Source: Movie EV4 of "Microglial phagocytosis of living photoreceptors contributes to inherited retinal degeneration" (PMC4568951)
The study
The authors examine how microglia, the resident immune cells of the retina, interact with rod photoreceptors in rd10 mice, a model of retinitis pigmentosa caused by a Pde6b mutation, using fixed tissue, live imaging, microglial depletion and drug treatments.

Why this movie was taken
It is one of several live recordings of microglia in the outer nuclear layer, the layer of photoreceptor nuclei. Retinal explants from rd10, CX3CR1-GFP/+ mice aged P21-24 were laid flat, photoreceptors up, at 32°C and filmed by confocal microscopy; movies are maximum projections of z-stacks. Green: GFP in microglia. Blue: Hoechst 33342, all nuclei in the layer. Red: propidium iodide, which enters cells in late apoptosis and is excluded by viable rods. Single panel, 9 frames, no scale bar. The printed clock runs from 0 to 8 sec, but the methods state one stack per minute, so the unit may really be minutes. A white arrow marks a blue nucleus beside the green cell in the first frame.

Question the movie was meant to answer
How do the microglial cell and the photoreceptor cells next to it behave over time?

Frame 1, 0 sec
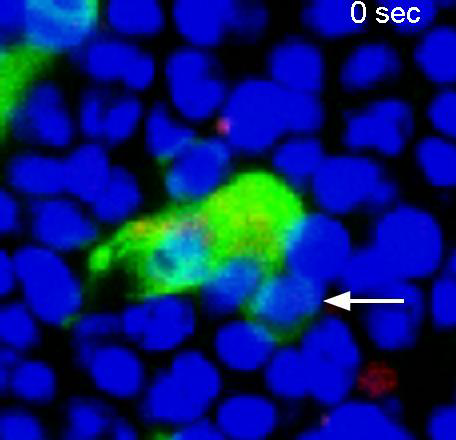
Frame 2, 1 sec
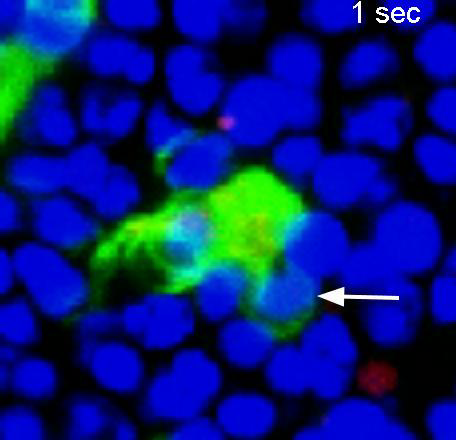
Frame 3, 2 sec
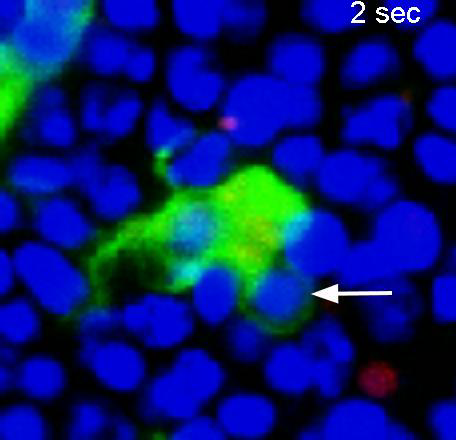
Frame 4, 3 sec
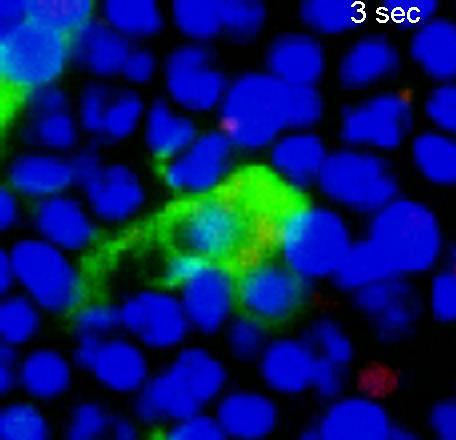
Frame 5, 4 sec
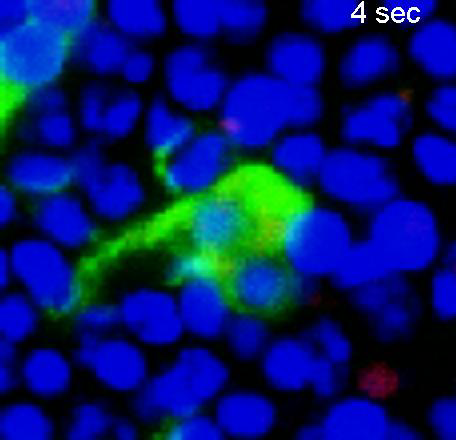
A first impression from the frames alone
A cell that excludes propidium iodide is gripped, held, pulled in and retained, in a hold-then-pull sequence. Seen: the rim already encircles the nucleus at clock 0 and holds it with little inward travel to clock 2. Rim and nucleus then move inward together in growing steps (3, 4, 5), slow at 6 and nearly stop at 7-8 under microglial cytoplasm. No evident propidium iodide appears and the cell is not released. Most neighbours move far less. Inference: the delay followed by acceleration suggests a distinct commitment step, such as cup closure, loss of rod adhesion or onset of contraction, rather than steady zippering. Early apoptosis or exposed phosphatidylserine would be invisible here, so the cell need not be healthy.

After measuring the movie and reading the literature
Microglia grip a rod, then draw it in
In this movie a retinal immune cell cups a photoreceptor that does not take up a dead-cell dye, holds it almost still for several minutes, then draws it into its body at first faster and then slower; the source paper already reports this sequence, but I found no speed profile in the parts I read.

What cannot be tested comes first: no z-stacks, membrane marker, contractility or phosphatidylserine reporter is available, so the first reader's commitment step is unproved, and the one proxy for it, ring completion before the pull, was clear in only 1 of 3 uptakes.

In this degenerating retina, an amoeboid microglia takes up a neighbouring photoreceptor. The first reader saw a rim grip a nucleus, hold it, pull it in and keep it, and the pixels bear that out for this one event. The nucleus moves 2.1, 5.5, 9.3, 12.2, 20.2, 10.4, 8.3 and 1.5 px per frame after drift correction, against about 2 px for the usual neighbour, 90th percentile 4-6 px. The lower edge of the GFP rim comes in with it. Target red stays at 0.7-3.5, against 68-101 for PI-positive debris.

Several measurements go against the stronger reading. The rim is distinct in 6, 8, 9 and 9 of 12 sectors at clocks 0-3, so it is not shown complete either at the start or before the pull. Speed ramps up gradually. A second nucleus within the microglia shifts as far as the target, and a touching neighbour shifts 36 px. The nucleus fades under rising GFP while the whole blue field dims, so retention means only that no release was seen.

The clock is doubtful. Figure 5D prints this event at 0, 8, 16 and 24 minutes. If its last panel is the last frame, a step averages three minutes and the near-still period lasts about six; spacing may be uneven, and the hold began before filming.

Stillness then faster movement recurs in EV2 and EV3, making 3 of 3 tracked uptakes, though these two were read by hand. In EV2 the target is ringed by 1 min, hardly moves until 4 min, moves in fits, and makes its largest step at 9-10 min. In EV3 another nucleus crosses at 7-8 min, leaving identity uncertain. The sampled frames of EV1, EV5 and EV6 gave no followed uptake.

Staged phagocytosis explains this, and the paper says so: contact, complete engulfment, translocation, mostly of PI-negative somata, with retention in phagosomes. The same group reports it again in rd10 explants, and zebrafish microglia carry phagosomes from branch tips to the body. What remains new is a speed profile. Intermittent pulling, axial motion or loosening adhesion could produce it equally well. The finding is real but largely already reported.

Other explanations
(1) Microglial body moves over a stationary rod: about 5%. Against, the target moves 64 px relative to the field while 36 of 40 nuclei move at most about 21 px. For, the green centroid also shifts toward it.
(2) Uneven frame spacing makes the apparent acceleration: about 15%. For, the movie's clock is wrong and the 16' panel fits even spacing imperfectly. Against, background change in the fastest step is not exceptional (blue correlation 0.972; range 0.939-0.987), and EV2 and EV3, clocked at 1 min, also show a delay.
(3) Axial motion or focal drift explains part of the profile, especially clocks 6-8: about 25%. For, background nuclei are lost and fade. Against for the middle, large lateral steps.
(4) Smooth zippering with no separate stage, intermittent pulling, or passive release of adhesion or tissue tension: at least 30%, not distinguishable here (overlaps with the best explanation, which does not fix the cause).
(5) Target already apoptotic but impermeable: cannot be excluded in this cell. Against as a general rule, engulfed rods in fixed tissue were predominantly negative for activated caspase-3, cleaved PARP and TUNEL.

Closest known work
Nearest: PMC4568951 (source; passages opened): same event and stages. Left as new: only the speed profile of this event (delay, ramp, stop), with similar hand-read profiles in two others. PMC4958518 (opened): same group, rd10 explants; probing, engulfment, permeabilisation and translocation toward the soma, with event rates scored, not motion. PMC9674339 (opened): zebrafish microglia form phagosomes at branch tips that are then transported to the body, or directly at the body; almost 60% of cups close and 40% abort; centrosome migration proposed as rate-limiting; targets are apoptotic. PMC4553390 (opened): zebrafish microglia engulf UV-ablated neurons, on average 27 min until complete engulfment. PMC5380344 (not opened, search abstract only): RhoA rises transiently at the cup just before ingestion, a lead for a contraction step.

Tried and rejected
Lateral drift as the cause: the largest registered shifts (about 4 px, at 0-1 and 6-7) do not coincide with the largest target step. Dead red channel: debris stays at 87-101 to clock 7 and 68 at clock 8. Ring closure before the pull: an angular fraction relative to core green rose 0.56 to 1.00, but this depended on falling core green; with a prominence test and arrow masking it gave only 6 to 9 of 12 sectors, so I do not claim it. Limits: EV2 and EV3 tracks are hand-read with no repeat reading; the second moving nucleus in EV4 was not profiled; blue is near saturated; literature search was brief (five searches).

